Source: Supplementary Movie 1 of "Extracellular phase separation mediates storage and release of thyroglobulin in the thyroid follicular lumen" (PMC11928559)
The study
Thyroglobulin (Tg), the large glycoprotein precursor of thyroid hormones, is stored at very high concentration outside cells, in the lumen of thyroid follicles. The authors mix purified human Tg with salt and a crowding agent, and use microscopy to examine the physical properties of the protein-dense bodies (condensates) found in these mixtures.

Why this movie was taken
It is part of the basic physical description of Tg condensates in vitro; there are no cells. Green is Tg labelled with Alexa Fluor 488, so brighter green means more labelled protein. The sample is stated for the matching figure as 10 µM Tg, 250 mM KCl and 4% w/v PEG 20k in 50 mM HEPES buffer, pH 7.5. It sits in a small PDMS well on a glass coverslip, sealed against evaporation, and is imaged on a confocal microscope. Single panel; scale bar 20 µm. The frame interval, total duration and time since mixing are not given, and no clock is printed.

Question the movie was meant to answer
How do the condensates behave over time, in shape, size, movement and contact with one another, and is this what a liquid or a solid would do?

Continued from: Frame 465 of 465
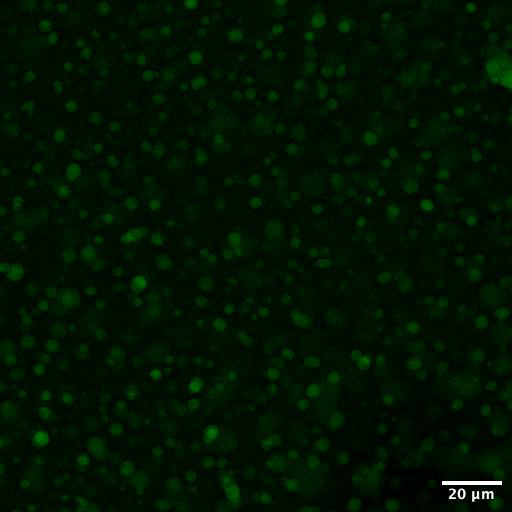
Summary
Thyroglobulin separates into a protein-dense phase within a dilute solution, probably because PEG crowds it together while KCl screens its charges. Frame numbers serve as times, since no interval is given. At frame 1, hundreds of mostly round condensates, about 2 to 7 µm wide, are already present. From the start they are carried in one direction at unequal speeds, which indicates flow of the solution rather than stage drift alone. This flow fades smoothly: typical movement falls from about 0.3 to 0.03 µm per frame. Some touching condensates fuse: a neck opens, and surface tension draws Tg into one rounder body. A doublet becomes a peanut by frame 24, an oval by 32 and nearly circular by 50. Similar mergers finish around frames 104, 178, 290 and 368, while another is still oval at 465. Other apparent partners slide past each other at different depths and separate (frames 50 to 73 and 104 to 126). One large, patchy body becomes nearly stationary and never forms a sphere. By frame 465, broad, dim bodies are more common among the sharp drops, probably because condensates have settled below the focal plane.

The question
The movie answers it partly. Many condensates behave as liquids: they are round, they fuse, and the products relax toward spheres. Frames 24 to 50 show this best, supported by 86 to 104 (a lobed body rounds) and 310 to 368 (a cluster becomes a sphere). Rigid particles would have kept their joined outlines. The liquid does not look the same throughout. In bodies about 4 to 6 µm wide, the elongation of the fastest early mergers decays with a time constant of about 12 frames; in most clear mergers after frame 213 it takes roughly 35 to 150. If frames are evenly spaced, rounding slows several-fold. Contact often does not lead to fusion, and the patchy body stays irregular, so uniform liquidity is not shown. Single-plane imaging leaves many contacts ambiguous. Without a time scale, viscosity cannot be judged, and shape alone cannot exclude elasticity or gelation.

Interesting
First, mergers round more slowly as the movie goes on. Tg may be ageing toward a more viscous or gel-like state, as other condensates do when their fusion weakens with maturation (PMC10226127). Many late mergers are also nearly stationary, so drag from the glass could contribute, and some early ones were slow too. Confidence is moderate. Timed optical-tweezer fusions far from any surface, with photobleaching recovery at set ages, would separate these.

Second, the patchy body contains dark pockets (frame 41) and remains irregular to the end. It may be a partly gelled cluster with trapped solution, or a drop pinned to glass. Confidence is low; z-stacks, local photobleaching recovery and non-stick coatings would separate these.

Third, large sharp drops fade while broad, dim bodies accumulate. A merged capsule in the upper right, sharp at 260, becomes a wider, faint, irregular body in the same place by 426. Larger drops may settle and perhaps spread or fuse on the glass. Sharp drops become somewhat fewer while their typical size stays about 3 to 4 µm, so the apparent lack of coarsening may partly reflect which drops remain in focus. I am fairly confident about settling, but less so about spreading. Time-lapse z-stacks, including the glass surface, would measure total volume and contact angles.

Fourth, neighbours often touch without fusing. Many of these lie at different depths; for the rest, thin solution films or surface charge, perhaps from Tg's sialylated glycans, may delay fusion. This is speculative. Pushing drops together with optical tweezers, with varied salt or sialidase-treated Tg, would test it.

